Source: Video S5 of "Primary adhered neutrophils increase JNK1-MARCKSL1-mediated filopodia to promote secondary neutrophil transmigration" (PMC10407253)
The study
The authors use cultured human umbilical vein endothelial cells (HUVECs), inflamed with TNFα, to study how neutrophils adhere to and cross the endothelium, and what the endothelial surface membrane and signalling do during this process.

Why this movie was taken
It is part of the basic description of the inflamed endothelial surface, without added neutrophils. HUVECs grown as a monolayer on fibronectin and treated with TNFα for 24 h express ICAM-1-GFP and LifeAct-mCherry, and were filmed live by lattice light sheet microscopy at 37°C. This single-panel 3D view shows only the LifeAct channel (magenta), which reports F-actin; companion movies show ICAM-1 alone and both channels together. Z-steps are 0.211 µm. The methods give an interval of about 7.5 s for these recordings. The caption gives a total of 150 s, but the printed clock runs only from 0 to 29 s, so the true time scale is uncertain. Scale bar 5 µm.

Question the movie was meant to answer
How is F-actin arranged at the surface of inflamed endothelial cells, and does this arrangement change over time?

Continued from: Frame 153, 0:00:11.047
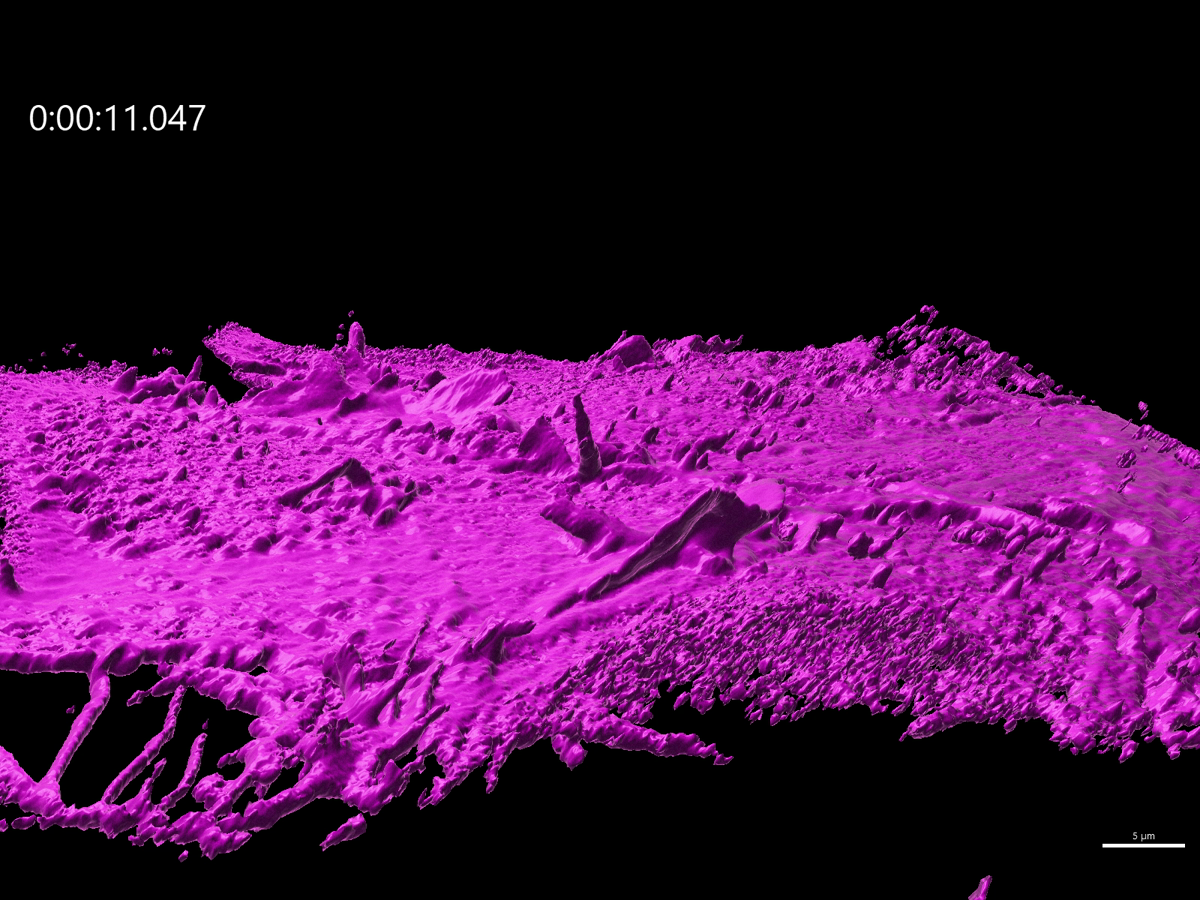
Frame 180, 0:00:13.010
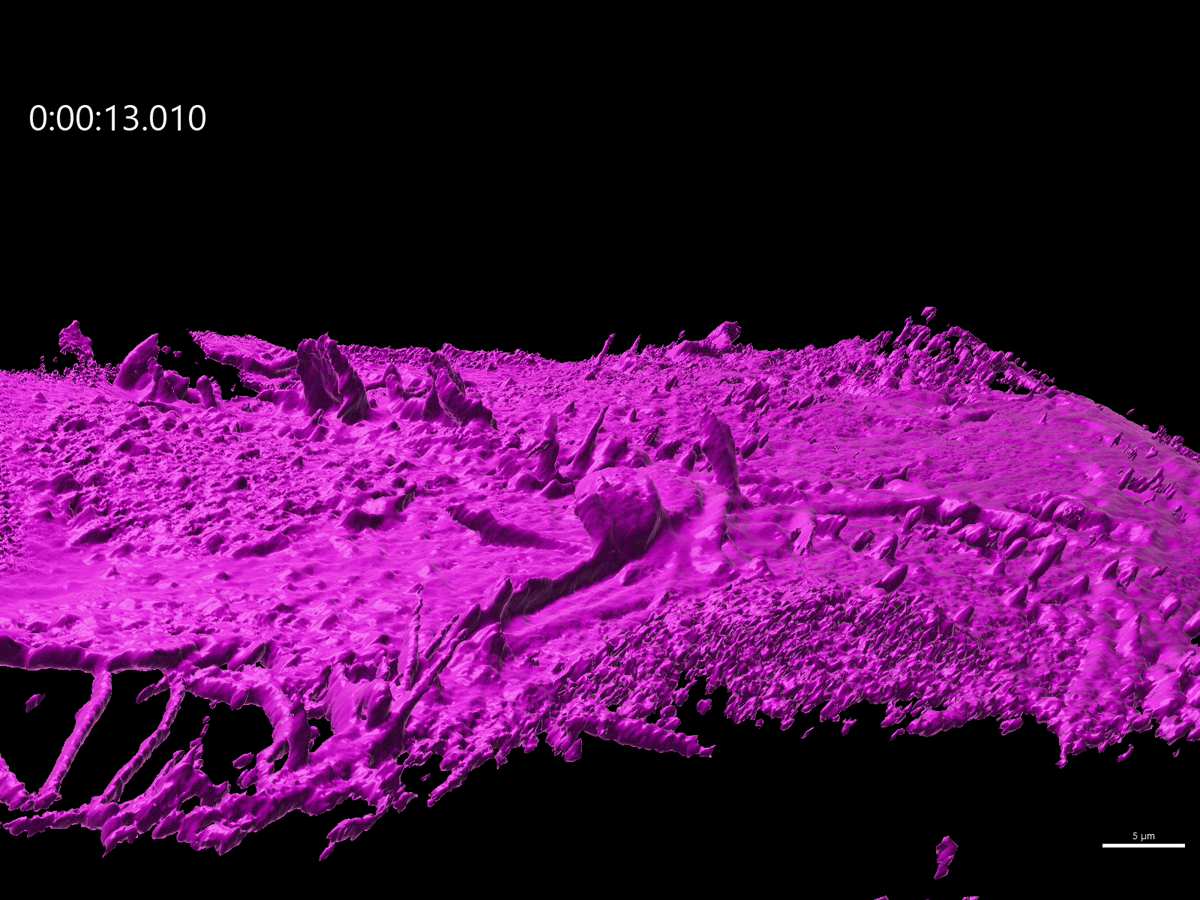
The endothelial cells rear up a large ruffle on the diagonal ridge, then curl it over, in two recorded steps, probably about 10 s. First, the sloping fold becomes a tall, buttressed sheet, joined at its base by a long arm over the smooth cortex. Next, the sheet is replaced by a rounded, cupped knob with curved folds beside it. This sequence strengthens the view that such knobs are folded sheets, and the earlier swelling here, gone in one step, was probably a fold too. A curling ruffle could close into a macropinosome, but no uptake is visible.

Farther back, low sheets rise into upright curtains, then become jagged, so this rise-and-fold behaviour is not confined to the ridge. Arp2/3-driven assembly may supply the sheets, with buckling and myosin pull refolding them.

At the gap, the two longer strands hold while a shorter one gives way to a jagged mass, so attachment at both ends may help strands to last. The bumpy fields keep their places.

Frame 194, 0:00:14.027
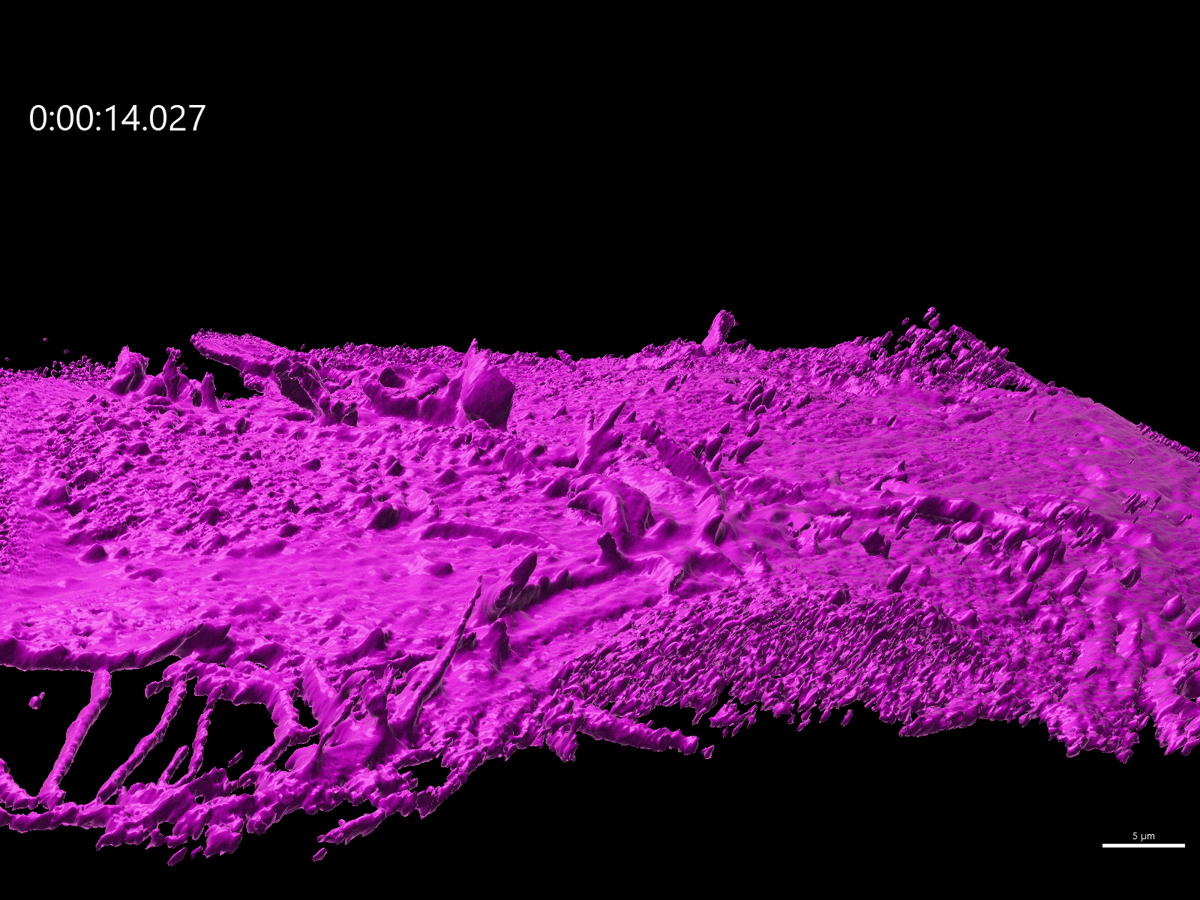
The endothelial cells let the large cupped ruffle on the diagonal ridge fall back into low, hooked folds, in a single recorded step. The knob opens into curled strips instead of shrinking as a sphere, which again argues for a folded sheet over a bleb. It also gives no support for macropinosome closure, although an internal vesicle that had lost its actin would be invisible here. Loss of support as filaments disassemble, or myosin pull, could drop the sheet this fast.

Toward the near margin, the strand running along the ridge is replaced by a long, free, leaning spike. Its length makes new growth within about 5 s very unlikely, so an existing bundle or sheet edge probably lifted away. Farther back, jagged curtains sink while a broad, pointed flap rises beside a looped fold.

At the gap, the two long strands hold and thin, shorter strands reappear where the jagged mass lay, so at least some of its actin was probably rearranged rather than lost. The bumpy fields keep their places.

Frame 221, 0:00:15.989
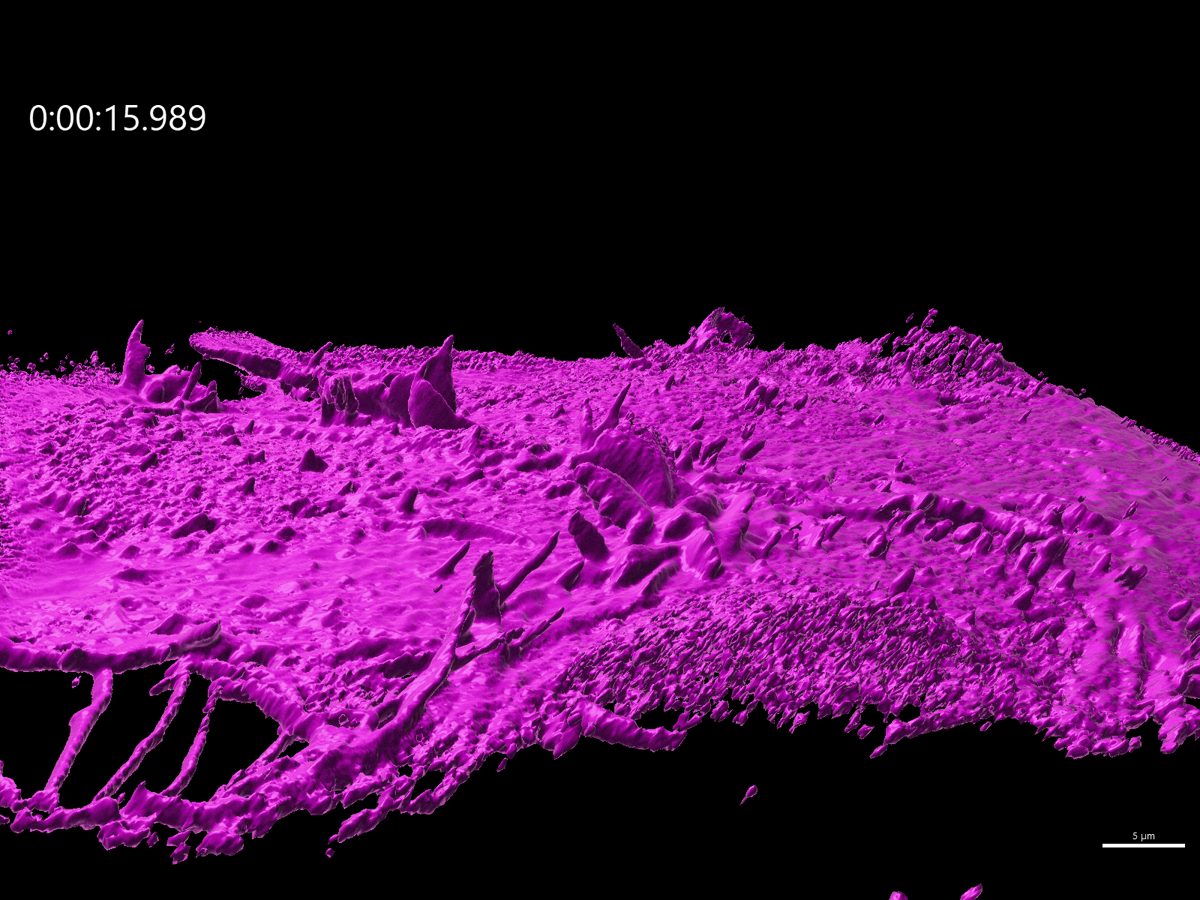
The endothelial cells raise a broad ruffle again on the diagonal ridge, in a single recorded step, probably about 5 s. The low, hooked folds give way to a domed, ribbed sheet with a scalloped fold in front. Its return at this site strengthens the case for a local assembly zone, where Arp2/3 could renew the sheet while existing folds swing upright. The ribs could be actin bundles within the sheet, although movement between optical sections could also produce them.

The ridge's near stretch breaks into separate flaps and points, so part of its steady line was probably folds lying along it. Toward the margin, a thick actin cable ending in an upright blade replaces the leaning spike, perhaps by bundling or folding. Farther back, flaps rise into pointed fins.

At the gap, the two long strands hold, a third now spans it, and the looped border beside them is replaced by the cable's base, so anchored actin also rearranges. The bumpy fields keep their places.

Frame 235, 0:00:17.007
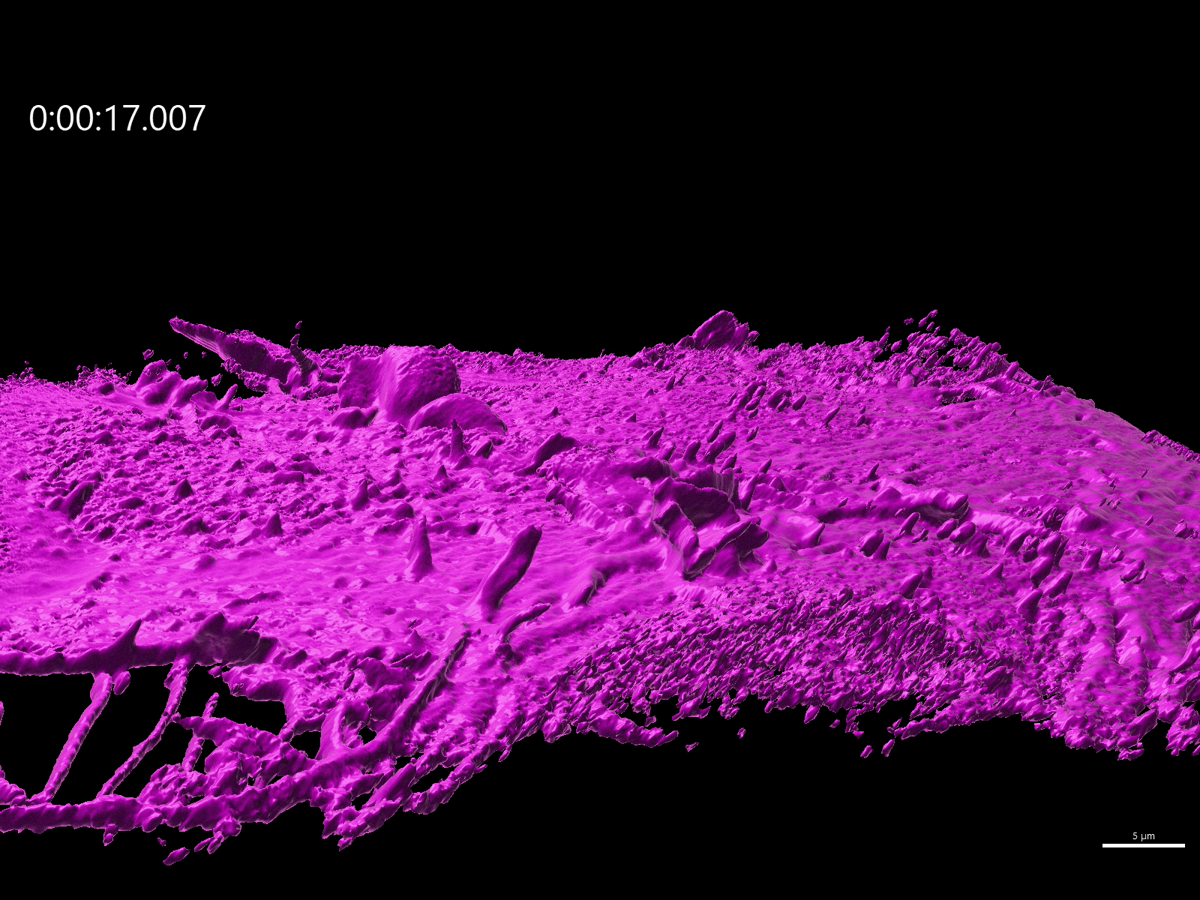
The endothelial cells collapse the ruffle on the diagonal ridge while raising another farther back, in two recorded steps, probably about 10 s. The domed sheet first splits into upright points beside a flat, leaf-like fold, then sinks into low, angular folds. Its ribs may have been the actin-dense parts that briefly stood as points, with buckling or disassembly of the weaker sheet between them. Farther back, pointed fins become a cupped sheet, then a broad, rounded, saddle-shaped fold, so the two sites are not rising and falling together. This favours local control over a cell-wide contraction.

Near the margin, the blade forks, then becomes a single leaning rod standing apart from the cable. I described them as one structure, but they were probably neighbours.

At the gap, the two long strands hold, while the third gains a side connection and then shortens into a tangled meshwork, so spanning the gap does not guarantee persistence. The bumpy fields keep their places.

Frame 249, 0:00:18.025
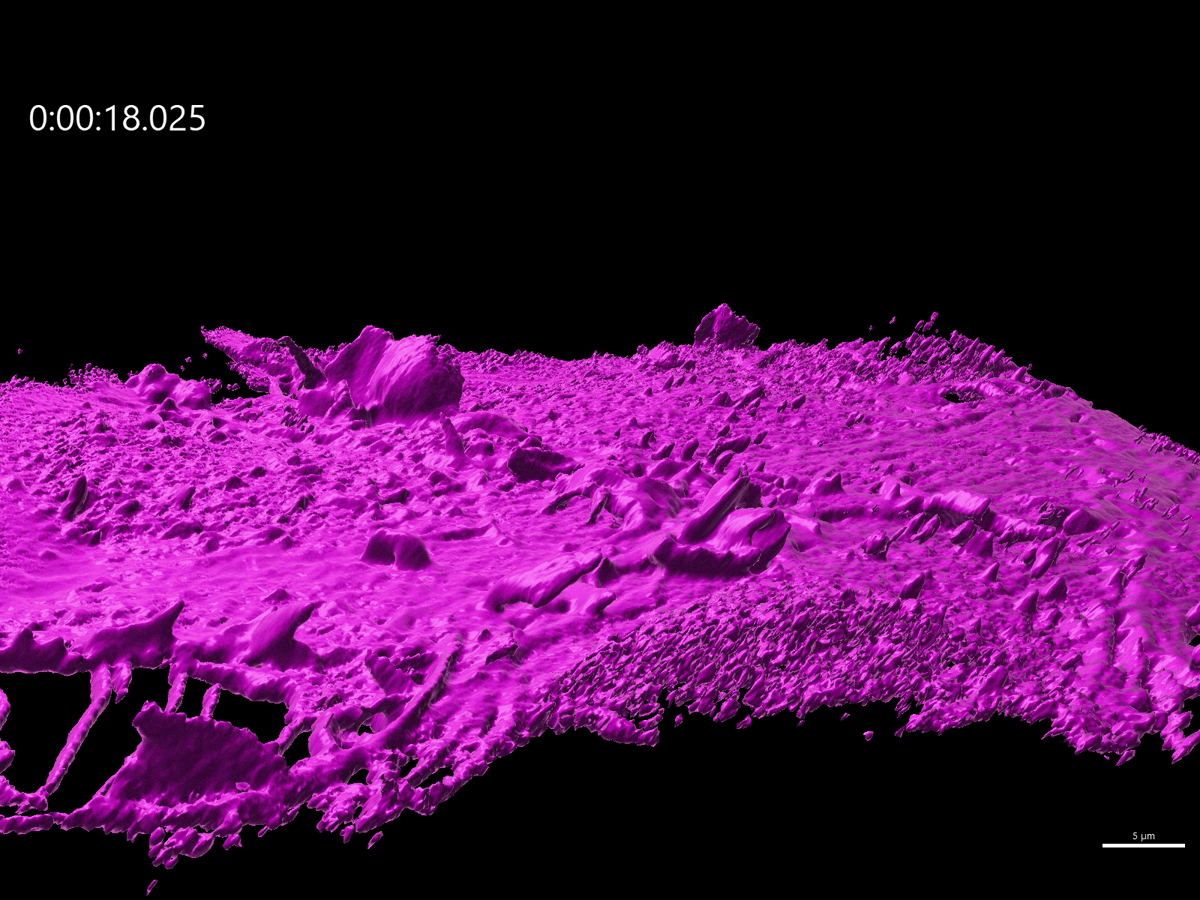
The endothelial cells throw up a broad actin sheet from the strip beyond the gap, in a single recorded step, probably about 5 s. It stands roughly 5-6 µm tall where part of the tangled meshwork lay. Such a rise far outpaces typical lamellipodial growth, so existing folded membrane and actin probably swung upright, perhaps with some Arp2/3-driven assembly. What I called a meshwork was therefore probably partly a crumpled ruffle. The sheet carries ICAM-1 in the companion recording, so it is a membrane fold and not bare actin. One long strand clearly holds; the upper end of the second remains, but the sheet may hide the rest. Pointed fins also rise on the gap's opposite border.

Farther back, the saddle-shaped fold becomes a taller, ribbed, cupped ruffle, while the diagonal ridge's angular folds become a low, curved trough with an upright tongue. Both sites thus remain active, though no macropinosome closure is visible.

Between them and the gap, the leaning rod is replaced by a fold lying along the cortex, and a slender spike by a low, two-lobed stub, suggesting toppling or folding. The bumpy fields keep their places.

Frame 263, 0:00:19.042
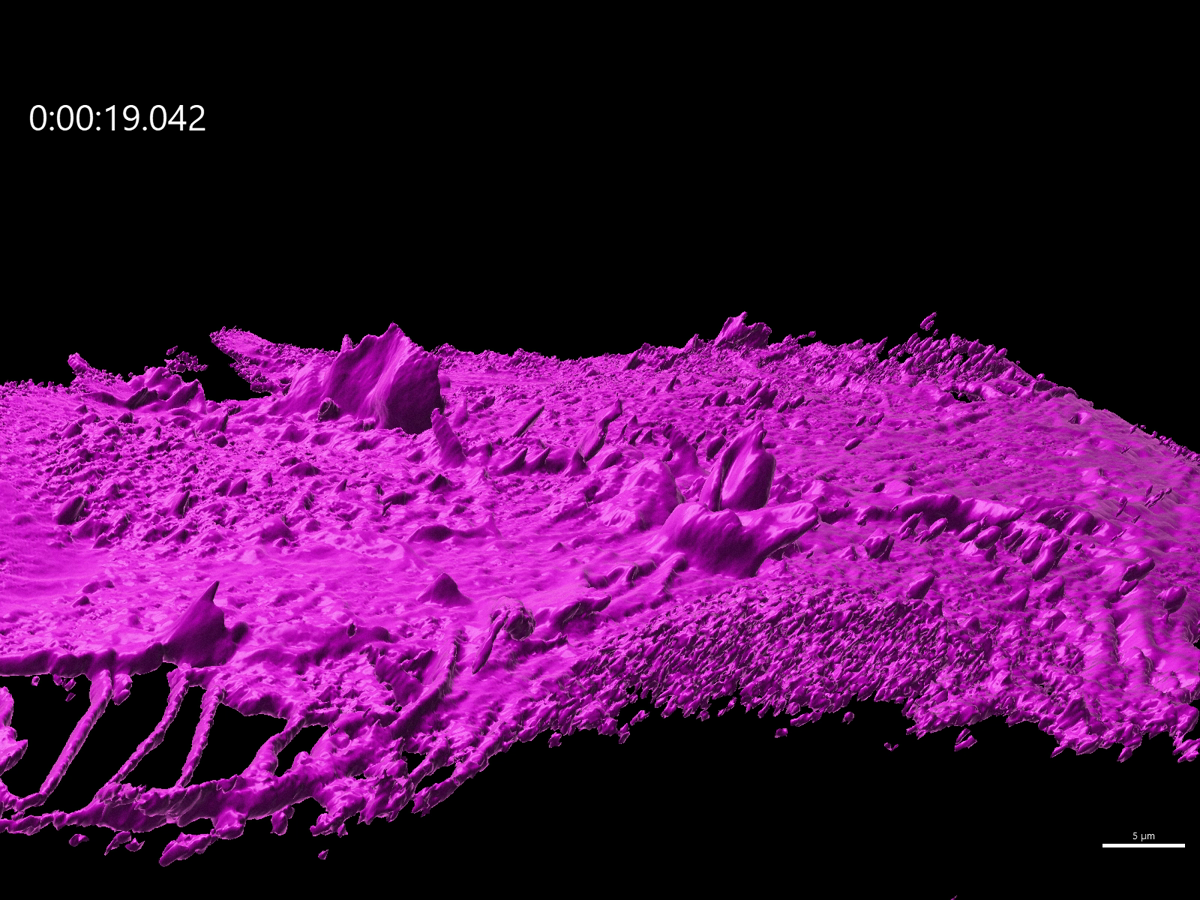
The endothelial cells drop the broad sheet beyond the gap in a single recorded step, probably about 5 s, while the strands behind it stay in place. The strip that bore the sheet remains low and narrow, and the ICAM-1-bearing membrane is down there too, so the whole fold fell rather than just losing its actin. Cofilin-driven disassembly could contribute, but losing over 5 µm this fast favours collapse. Its fall uncovers four strands spanning the gap. The second long strand had therefore only been hidden, and the two stubs seen above the sheet were probably the upper ends of strands already in place, as expected of tensed bundles anchored at both ends.

On the gap's opposite border, two leaning fins give way to one upright, pointed fin. The diagonal ridge's trough is replaced by a domed, ribbed fold with paired blades behind it, and the cupped ruffle farther back sharpens into a peaked sheet. Both sites thus refold rather than switch off, with Arp2/3 possibly renewing their actin. The two-lobed stub is gone and a small cone stands several micrometres away, probably a separate protrusion, while the bumpy fields keep their places.

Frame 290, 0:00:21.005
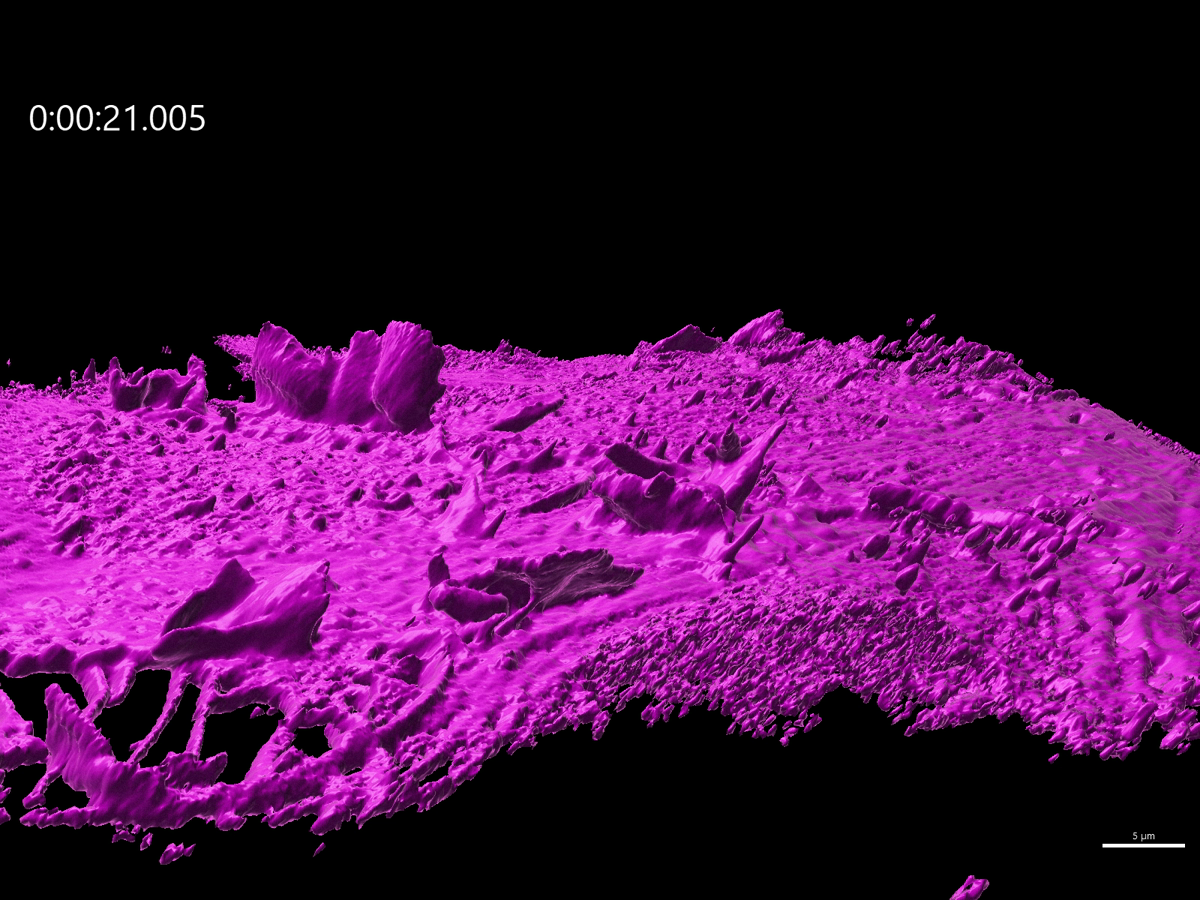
The endothelial cells enlarge ruffles at several sites in two recorded steps, probably about 10 s. The far peaked sheet opens into a cup, then a pleated curtain over 10 µm long, and the fin on the gap border widens into a broad, folded ruffle. Growth through both steps suggests that Arp2/3-driven assembly may be extending these sheets, although unfolding of stored membrane could contribute.

Beyond the gap, a tall sheet rises again where one had just collapsed, then narrows. Its quick return favours folding down and swinging up over complete disassembly.

On the diagonal ridge, the dome and paired blades give way to separate flaps, then a low, curled fold with a long point. Nearer the margin, small remnants become an upright blade and strip, then a wide, looped sheet. Several sites now expand together, so a shared stimulus is possible, but the ridge's different course still fits local control. Gap strands remain where the sheet leaves them visible, and the bumpy fields keep their places.

